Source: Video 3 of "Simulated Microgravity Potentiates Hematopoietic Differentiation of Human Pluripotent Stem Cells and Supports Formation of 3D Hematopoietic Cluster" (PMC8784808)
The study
The authors differentiate H1 human embryonic stem cells towards blood stem/progenitor cells on Matrigel-coated flasks, in a three-step defined protocol (days 0-2 mesoderm induction, days 2-4 hemogenic endothelium induction, days 4-7 blood progenitor induction). Flasks are kept either static (normal gravity, NG) or on a random position machine (simulated microgravity, SMG).

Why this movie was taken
The text cites Videos 2 and 3 together for the appearance of day 7 cultures. The file has no descriptive caption and no label in the frames seen; this one is probably the SMG culture, but whether it is SMG or NG is not certain. It is a single-panel, greyscale transmitted-light (phase-contrast-like) view with no fluorescent marker. Frame interval, duration and scale are not given. It is not stated whether this is a time lapse or a live view in which the field or focus is moved, so changes between frames may come from the microscope; the first and last frames differ in focus and field.

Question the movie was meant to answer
What do the cells look like, and how are they arranged, at this stage of differentiation?

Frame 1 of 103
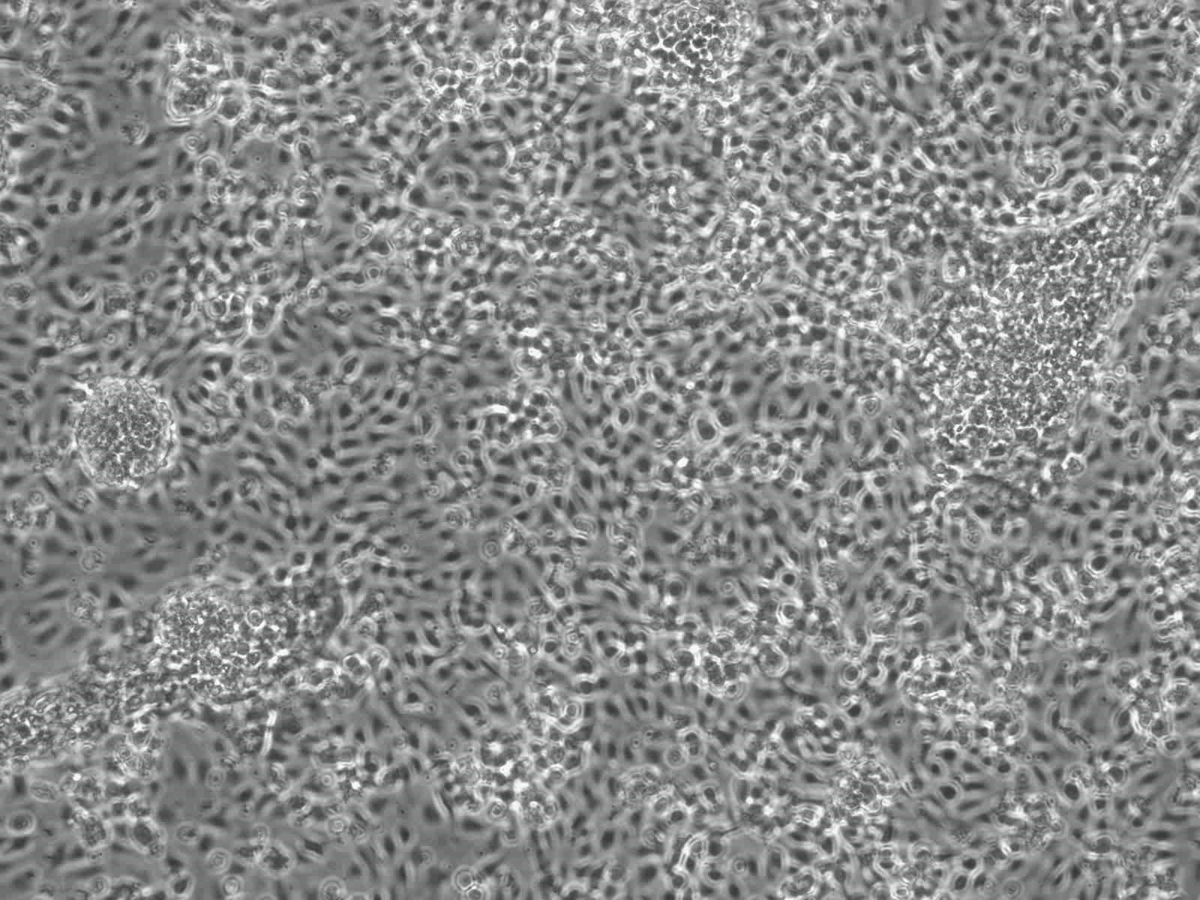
By day 7, this culture should be in the blood-forming step of its differentiation. Human embryonic stem cells were first directed to mesoderm, then to hemogenic endothelium, an adherent vessel-lining cell type. In other work, some hemogenic endothelial cells undergo endothelial-to-hematopoietic transition: they switch on blood genes such as RUNX1, loosen their junctions, round up and bud off as progenitors, often in clusters. The study asks whether simulated microgravity changes the yield or arrangement of these cells; this flask is probably the microgravity one.

The cells have already sorted into two arrangements. Most form a nearly confluent sheet, spindle-shaped to polygonal, with a few sparser patches where they spread flatter; this is probably endothelial and stromal-like. Above it, small round cells pack into a compact ball, an elongated ridge and a large mound that tapers into a cord, with smaller bright groups across the sheet. Single round cells ringed by out-of-focus halos lie off the sheet's focal plane, as expected of loosely attached or released cells.

The rounded clusters fit emerging blood progenitors, but shape alone cannot exclude leftover stem-cell colonies, other mesodermal aggregates or dying cells. One frame also cannot show budding or release.

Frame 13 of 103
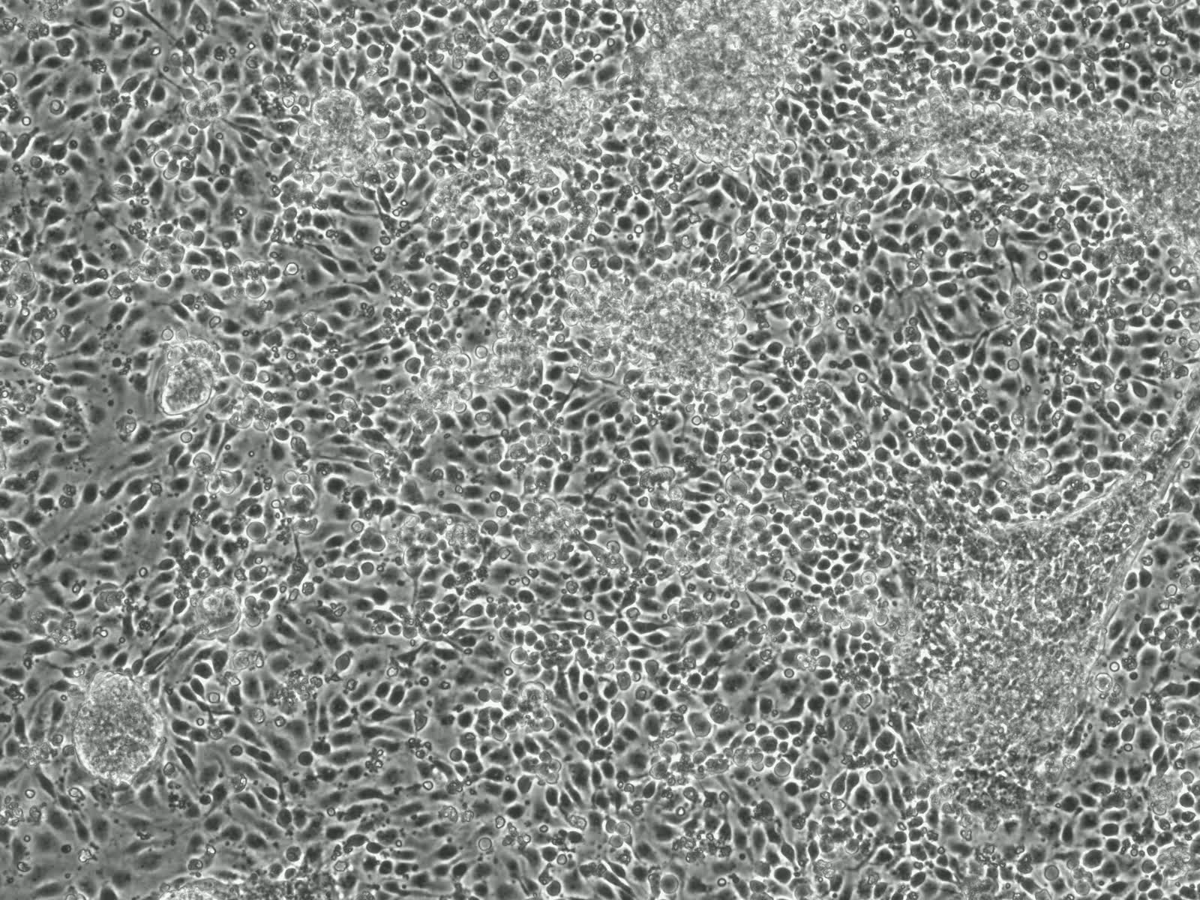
The cells themselves show no resolvable rearrangement over this interval. The same ball and tapering mound persist while the operator refocuses onto the sheet and moves to a neighbouring area, so this stretch is a survey of the culture, not growth or migration.

With the adherent layer in focus, its cells are more varied than I first described: many are compact, polygonal to rounded and tightly packed, while spindle-shaped, flatter cells dominate the sparser side. A large heap of round cells loses detail as the sheet sharpens, supporting the idea that such heaps are piles standing above it. The ball and tapering mound stay readable in both planes, as thick tissue would. More mounds and a broad ridge come into view, so piling up is widespread here.

Rounded cells crowd around several mounds, an arrangement that would suit hemogenic endothelium giving rise to blood progenitors. Local crowding or proliferation could produce the same pattern, and no cell is seen rounding up, budding or detaching.

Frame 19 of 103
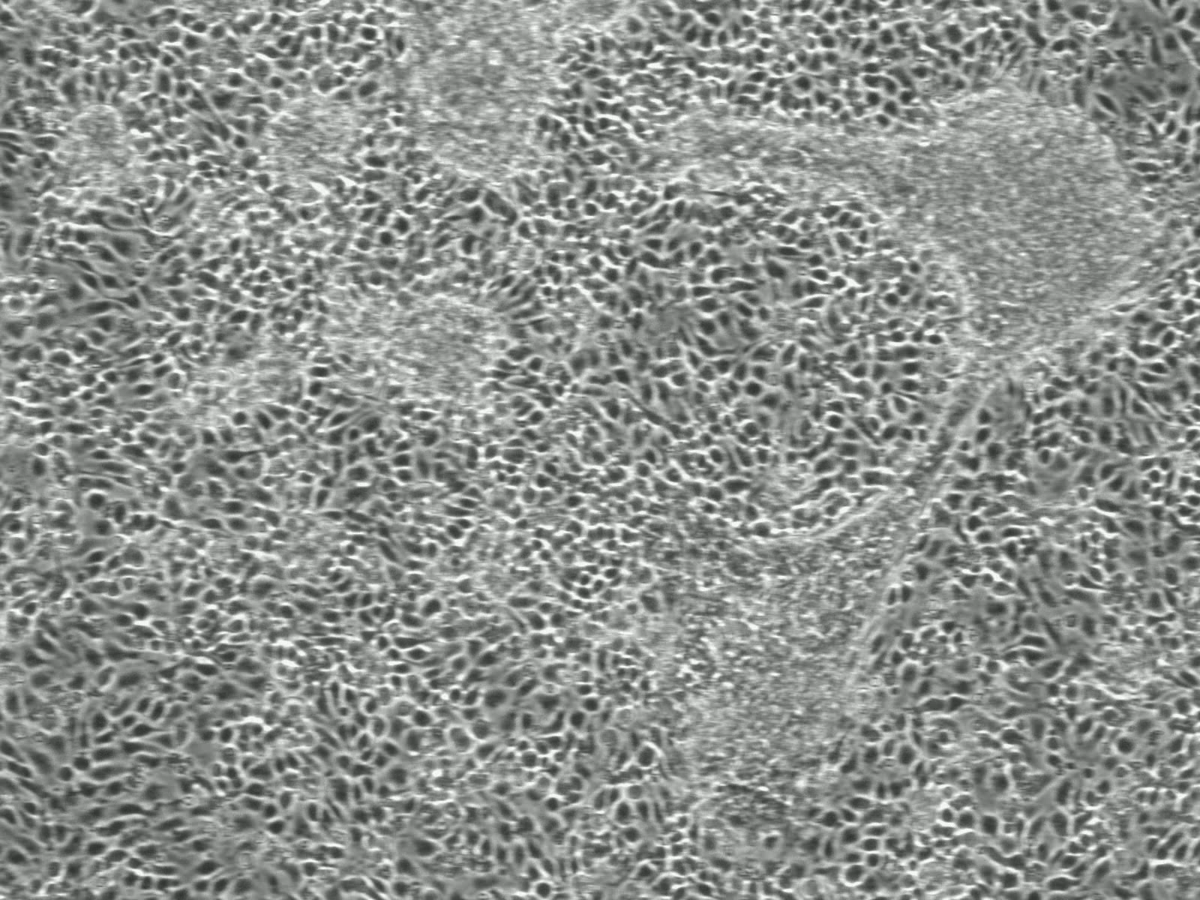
The cell piles are not all separate islands: the ridge runs into a larger, dense mound, and the cord from the tapering mound reaches that same mound. Together they make a connected, thickened band around much of a patch of sheet, where compact polygonal cells remain individually visible. The cells themselves do not visibly rearrange; the culture holds still, then the field slides sideways to expose this region, and the streaked cell outlines are motion blur, not elongation.

The band's smooth, concave inner edge and the narrow, straight-sided cord suggest tissue under tension. Probably, actomyosin contraction within cohesive cells draws crowded regions into mounds linked by cords, as happens in other dense cultures. Local overgrowth or a partly lifted, folded sheet could look similar. This architecture need not be hematopoietic: the mounds might hold blood progenitors, but their interiors are too dense here to tell, and no budding or release is visible.

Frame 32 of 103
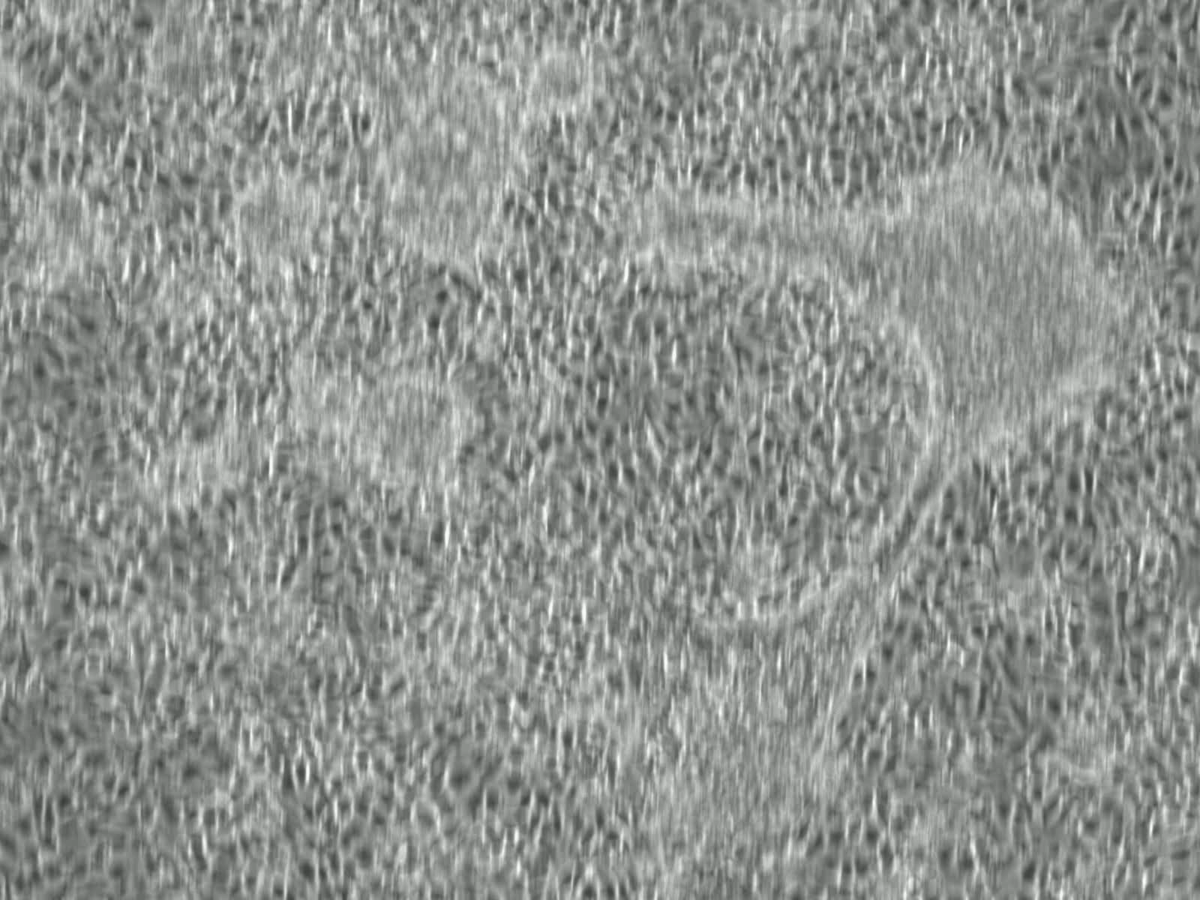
The cells hold their arrangement while the focus is shifted briefly off the sheet and returned; the final streaking is the field moving. Sheet and piles soften together here, unlike the opening view, where heaps were crisp over a blurred sheet. The focus therefore probably dipped toward the underside, and the pile interiors stay too dense to read.

The pause before this dip shows that the piles differ in kind. The smaller ones have scalloped rims of round, bright-edged cells lying over the adherent layer, with similar single cells scattered nearby. The large mound is finely grained and compact, and elongated cells fan out from part of its margin. The cord reaching it carries straight, lengthwise bright lines. Both features fit the idea of a cohesive tissue pulling on its neighbours.

The loose heaps are the better candidates for blood progenitors: in other work, cells leaving hemogenic endothelium lose spread shape and adhesion, and gather as round clusters. Dying or overcrowded cells could look similar without markers. The heaps keep their places, so they are probably still weakly attached or settled, and no cell is seen budding.

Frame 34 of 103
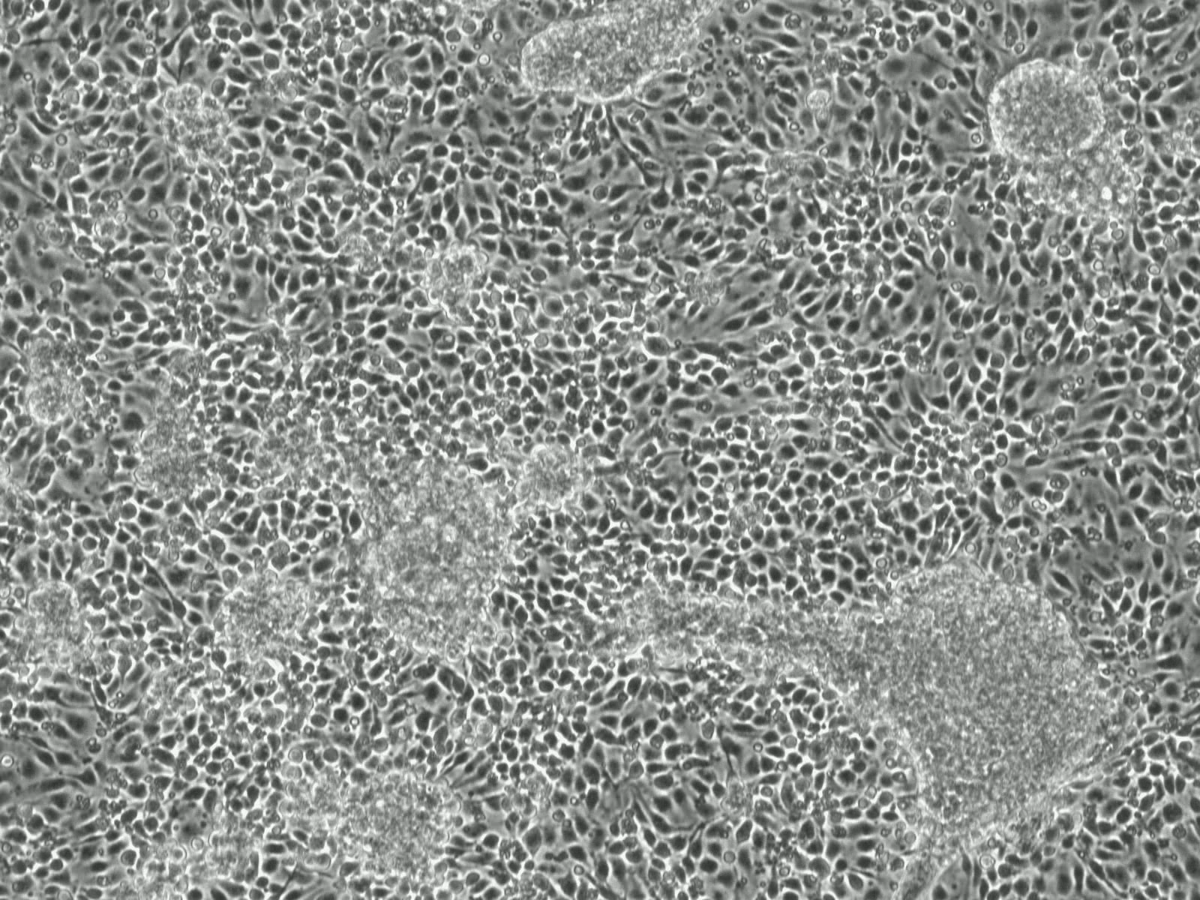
The cells keep their arrangement while the field slides along and settles with the sheet in focus, so this adds anatomy rather than an event. A sharply rimmed ball and an elongated mound now lie beyond the large mound, on its far side from the opening ball and ridge, so they are a new pair and compact aggregates recur across the culture. Their smooth, rounded outlines suggest compaction, probably through cell–cell adhesion and cortical tension that minimise exposed surface. Elongated cells converge on the elongated mound's edge, as they do around the large mound, which again fits local traction.

This ball also borders a looser patch of round, bright cells, whereas the opening ball sat among spread cells with no such heap, so compact and loose piles can adjoin but need not. Loose cells might be shedding from the ball or being drawn into it; neither is visible.

The sheet grades from tightly packed, rounded cells near many heaps to spread, spindle-shaped cells in sparser patches, with small ringed cells scattered over both. That would suit endothelial-to-hematopoietic transition, but density alone can round cells, and some small ones may be debris or dying.

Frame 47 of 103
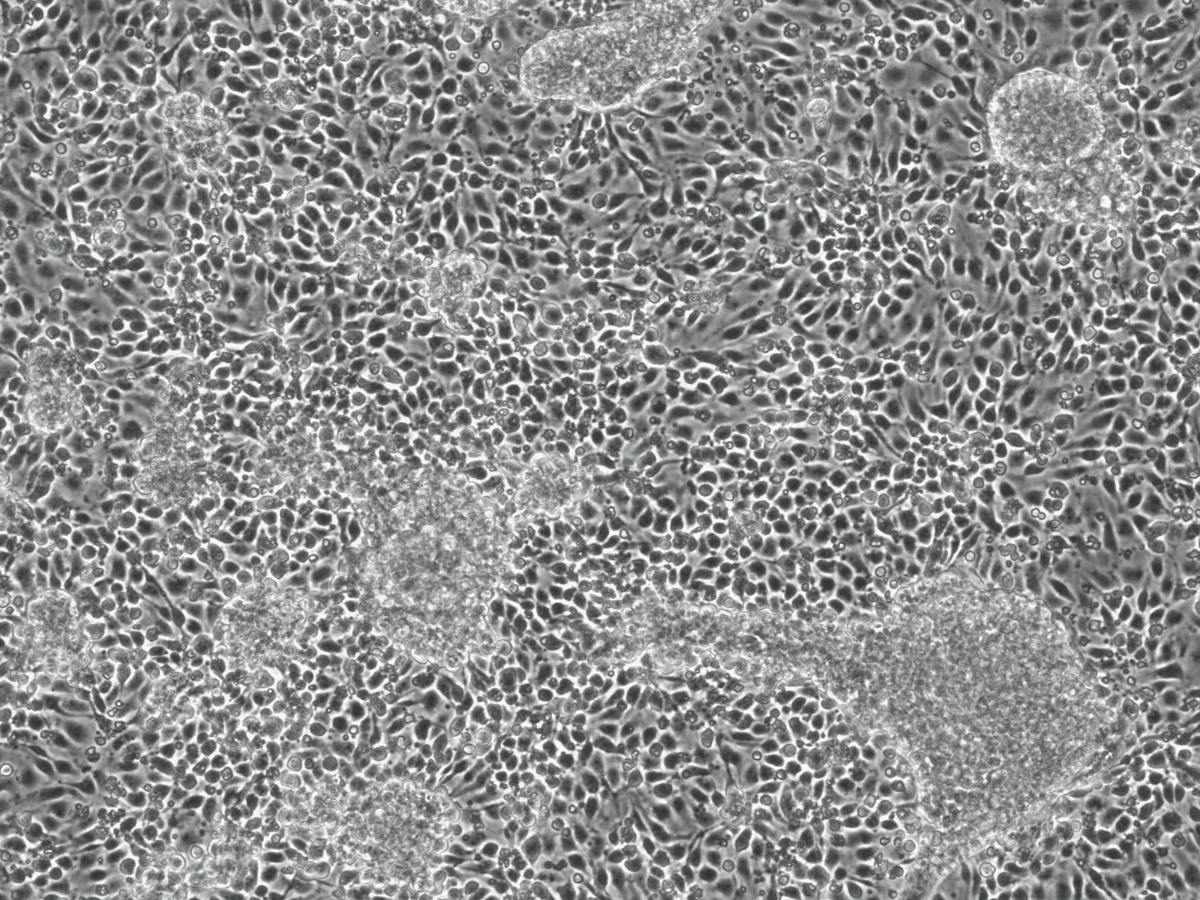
The cells hold their arrangement, and the same heaps and spread patches return after the focus is raised and lowered, so this is a look through depth rather than a biological change.

The pass lets the ridge be read for the first time. With focus above the sheet, the arm running from the large mound resolves into closely packed, rounded, bright-edged cells, like those in the loose heaps. It is therefore a linear pile of rounded cells, unlike the narrow, straight-lined cord on the mound's other side, which is now almost wholly out of view. The large mound stays finely grained, so loosely packed and compact cells appear continuous in one structure. In the upper plane the ball and its looser patch also lie within one continuous outline, so the patch is probably attached to the ball, not merely resting beside it.

A row of rounded cells on an adherent layer would suit progenitors gathering over hemogenic endothelium, but crowding could produce it too. Small ringed cells scattered over the sheet largely keep their places, so they are probably settled or weakly attached. No budding or release is visible.

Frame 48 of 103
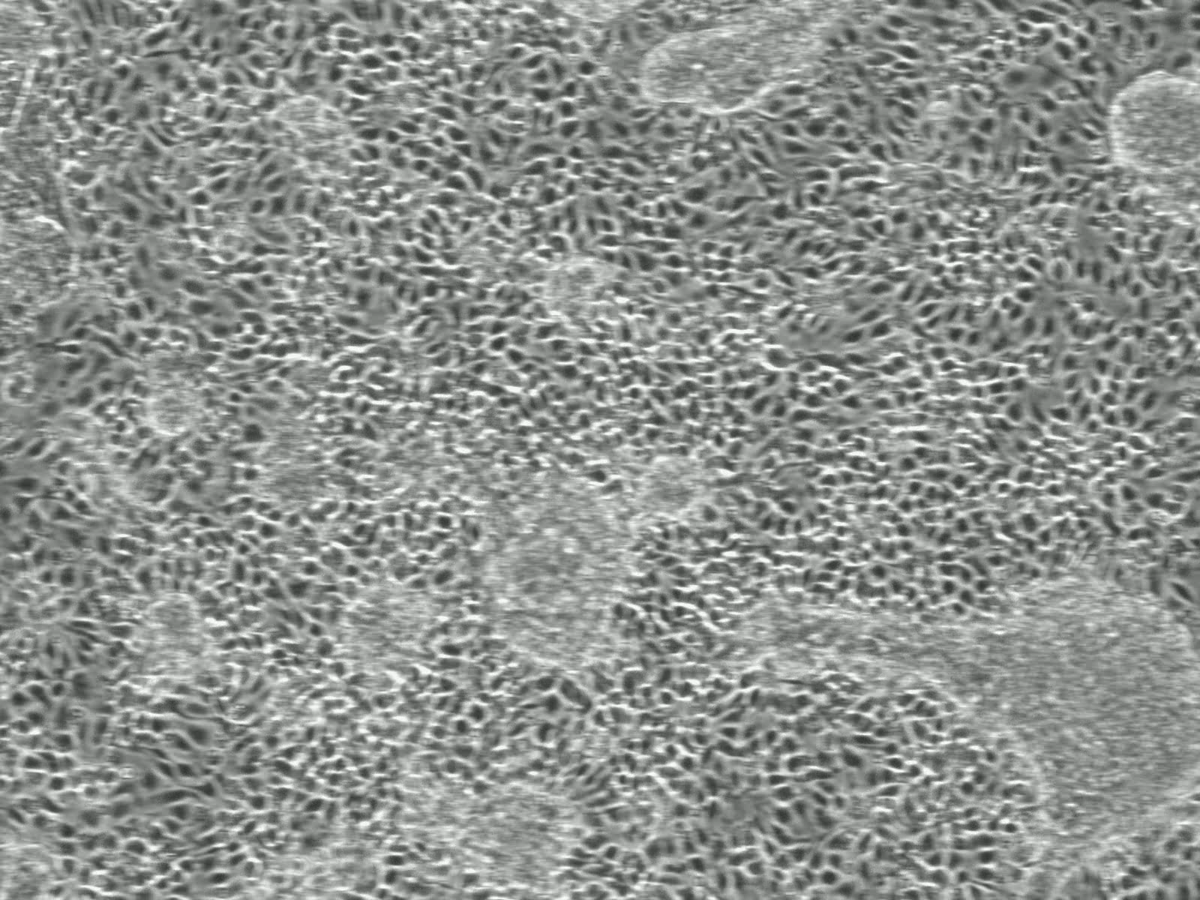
The cells do not visibly change: the ball, the elongated mound, the loose heaps and the large mound with its ridge all shift together and keep their spacing, so the field is moving over a standing culture. The sideways stretching of cell outlines is motion blur, not cells elongating or aligning.

The heaps travel in step with the sheet beneath them, which fits my earlier view that they are attached or settled rather than drifting freely, although one short move is a weak test of adhesion. The small ringed cells are too smeared to judge in the same way.

The move begins to expose another finely grained, bright-rimmed area beside a sparser patch of flatter cells. It is probably a further compact mound or ridge, which would extend the patchwork of piled and spread cells, but its cell shapes and identity cannot be read yet. No budding or release is visible.

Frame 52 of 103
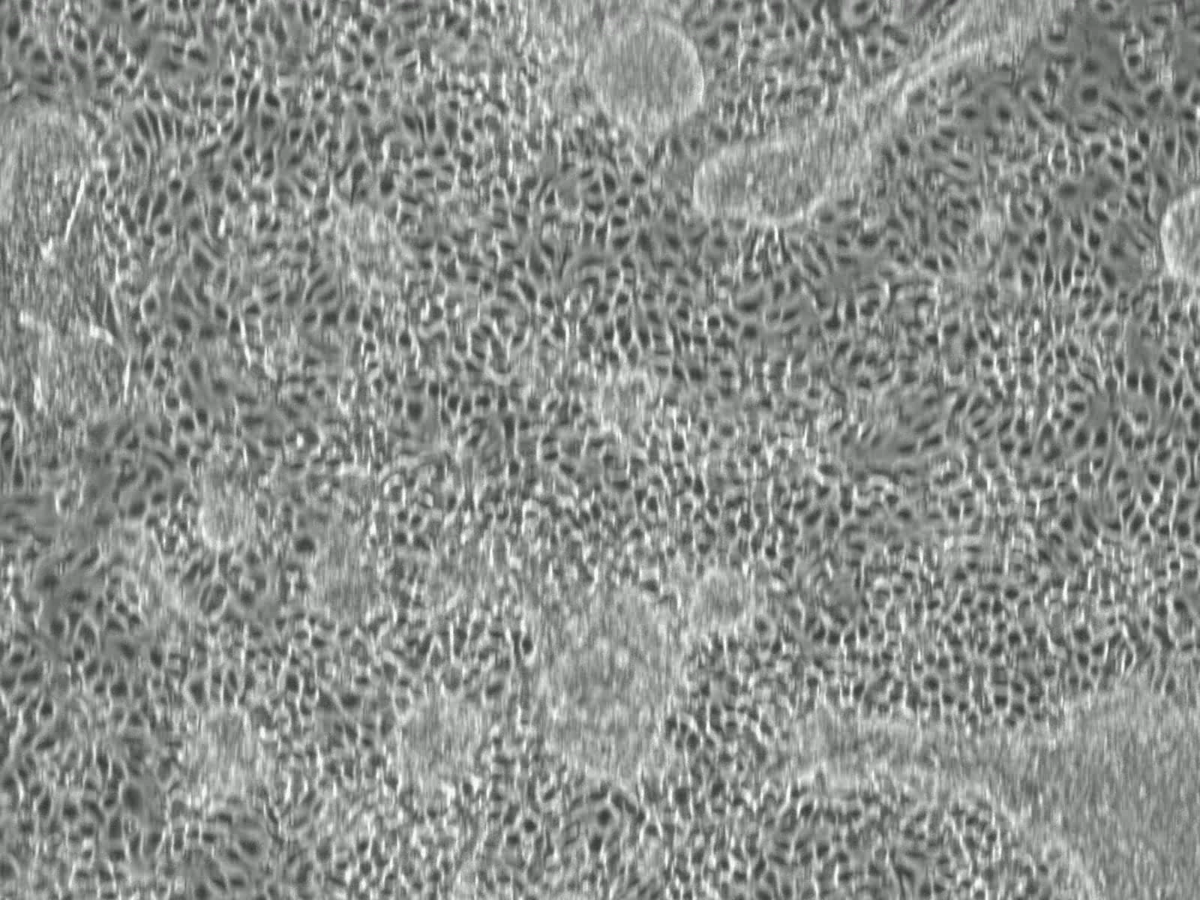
The cells hold their arrangement again: the field pauses in focus, then slides to expose neighbouring culture, so the final lengthwise streaking is motion blur.

During the pause, the cells around the loose heaps form a mixture rather than two clean layers. Dark, spread polygonal cells, spindle cells with long thin processes and compact, bright-edged round cells sit side by side, and spindle cells splay out from at least one small heap. Such intermediate shapes would suit hemogenic endothelium partway through losing its spread form, but crowding or mixed lineages could produce them too.

The elongated mound proves to be the blunt end of a longer structure, tapering into a narrow, bright-edged neck, and another smooth ball lies near it. Probably cohesive tissue is compacting into balls joined by strands. The finely grained area at the sparser edge carries sharp bright creases, so it may be a wrinkled or partly lifted sheet rather than the simple mound I suggested. No budding or release is visible.

